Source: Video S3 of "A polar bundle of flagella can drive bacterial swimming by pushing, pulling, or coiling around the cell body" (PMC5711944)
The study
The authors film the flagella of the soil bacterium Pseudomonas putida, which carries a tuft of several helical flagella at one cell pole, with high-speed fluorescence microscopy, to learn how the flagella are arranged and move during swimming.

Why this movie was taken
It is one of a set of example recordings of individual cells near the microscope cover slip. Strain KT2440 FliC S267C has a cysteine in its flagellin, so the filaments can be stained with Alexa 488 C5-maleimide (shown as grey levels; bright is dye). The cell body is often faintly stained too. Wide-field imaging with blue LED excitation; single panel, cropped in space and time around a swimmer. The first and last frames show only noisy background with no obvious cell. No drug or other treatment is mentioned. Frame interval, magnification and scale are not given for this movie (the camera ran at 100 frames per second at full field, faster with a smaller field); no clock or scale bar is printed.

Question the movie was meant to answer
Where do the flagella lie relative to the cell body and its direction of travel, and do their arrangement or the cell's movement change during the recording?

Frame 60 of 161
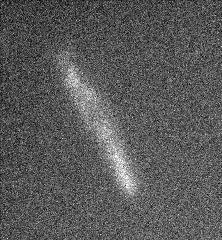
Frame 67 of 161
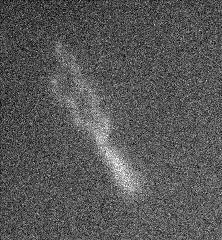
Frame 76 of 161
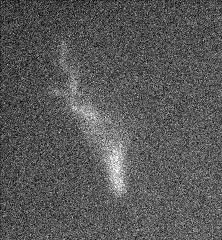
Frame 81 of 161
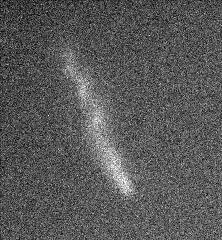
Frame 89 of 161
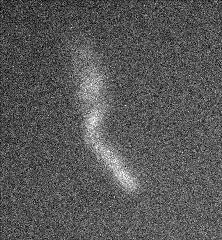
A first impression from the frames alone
The change from pushing to pulling passes through a long stop in which the bundle opens and re-forms before the cell backs away. Frames show the body tip stop near 61, two separate strands at 65-71, re-gathering by about 81, and sustained backward motion only from about 100. The reversal is therefore a series of states lasting tens of frames, not an instant flip. Motors in one tuft reversing together could be fast, so the delay needs explaining. It is inferred, not seen, that the motors pass through a real pause, or that individual motors switch at different times and briefly cancel each other's thrust.

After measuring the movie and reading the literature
Bacterium's flagella stop and splay before reversing
In the one push-to-pull reversal filmed here, the bacterium's flagella nearly stop and fan out, then move again for a short while before the cell backs away; the paper's own caption for this video already describes the stop and the fanning-out.

What cannot be tested comes first: the movie does not resolve rotation of single filaments and has no clock, so neither motor direction nor motor-by-motor timing can be read. The counts are one push-to-pull event in one cell.

The cell enters pushed by a rear tuft, stops, and leaves backwards. Its leading tip advances 4 to 5 pixels per frame until about frame 60, stays put from 61 to 94, and retreats from about 95. The rear half widens from about 6.5 to 10 pixels at 67-68 and narrows to about 7 by 81; two strands are plain by eye. Brightness is not constant: it dips by about a quarter near frame 70 and partly recovers.

The halt has two parts. At 61-79 shapes change slowly, more than a simulated still cell would (0.14 against 0.00-0.05) but drifting gradually with time lag, unlike either run. At 80-94 the cell whirls and kinks without advancing. Simplest reading: the motors pause, the slack bundle falls apart, and on restart it must re-form before it pulls. The pause is inferred. Cancelling motors are unlikely in the quiet stage and untestable in the whirling stage; light surface contact is also possible.

Other movies: all three chosen for stops or reversal show stops with reduced shape change, though the drop is small in MOESM8 and in one MOESM7 stop. Splaying appears in two of three; MOESM9, the only other push/pull reversal opened, keeps its helix. A pusher, MOESM2, shows no halt during its continuous run, but its shape index varies widely, so that index alone does not identify a stop. The long whirl before thrust is missing from all four clear restarts, which resume within 1 to 5 frames. It is therefore not a general step.

The source paper already states the main finding. This video's caption says that rotation 'shortly stops and the bundle disassembles' before the motors reverse, and the text cites it for bundles coming apart in pauses. The same text calls the switch 'sudden' and 'synchronous', loose wording for two movies that both contain stops of tens of frames. Figures 1-5 and S2-S3 show no push-to-pull sequence. A later model assumes pauses between modes.

What is left as new is the timing in one cell and a short whirling stage of unknown cause. The finding is real but already in the source, so it scores low.

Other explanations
1) Motors switching at different times and cancelling thrust. Needed test: rotation of each filament; cannot be run at this frame rate and labelling. Unlikely at 61-79, where filaments change little; possible at 80-94, about 25%. 2) Brief contact with the cover slip during 80-94: no test of height is possible; the body segment shifts sideways about 10 px, so it is not rigidly pinned, but tethering near one point is not excluded; about 20%. 3) Aborted wrapping: kinks at the flagellated pole at 82-83, 85, 89 look like the proximal bending in Fig. 3 and Fig. S2, but no coil around the body forms; about 10%. 4) Out-of-plane motion hiding travel: brightness dips about a quarter around frame 70, which splaying or tilt could cause, but length is kept; about 5%. 5) Aliasing making fast filaments look still: the gradual growth of change with lag and sharp strands argue against it; under 5%.

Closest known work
Nearest: PMC5711944 (opened, source): same cell, same pause and disassembly before reversal. Left over: the timing of the steps and the whirling stage before retreat, 1 cell. PMC9021275 (opened at passages): models push, pull and wrap with pauses in between; one flagellum stands for a synchronous bundle, so no splaying or staged restart. PMC9765564 (opened at passages): restates runs interrupted by stops and reversals; no bundle opening found there. PMC7696710 (abstract only): time lags between switching of two E. coli motors. PMC3747275 (abstract only): simulated unbundling from mismatched torques. PMC7385427 and PMC3719506 could not be opened.

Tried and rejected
Strand-by-strand asynchrony: four-segment shape change and lateral traces give higher distal values at 75-79, but distal signal is weak; no claim. Lab-frame correlation is affected by translation; the registered index is used instead. The automatic onset rule in a check put the main movie's shape onset at 72, not 80, because the pulling run itself has a low index; the lag would then be 22 frames, so I quote 80 from a check as the cautious value. In MOESM8 the rule gave 59 against speed onset 85, but stop and run indices differ by only 0.06, so that event is not counted for or against. MOESM14 whole-image correlation was too mixed to time pauses.

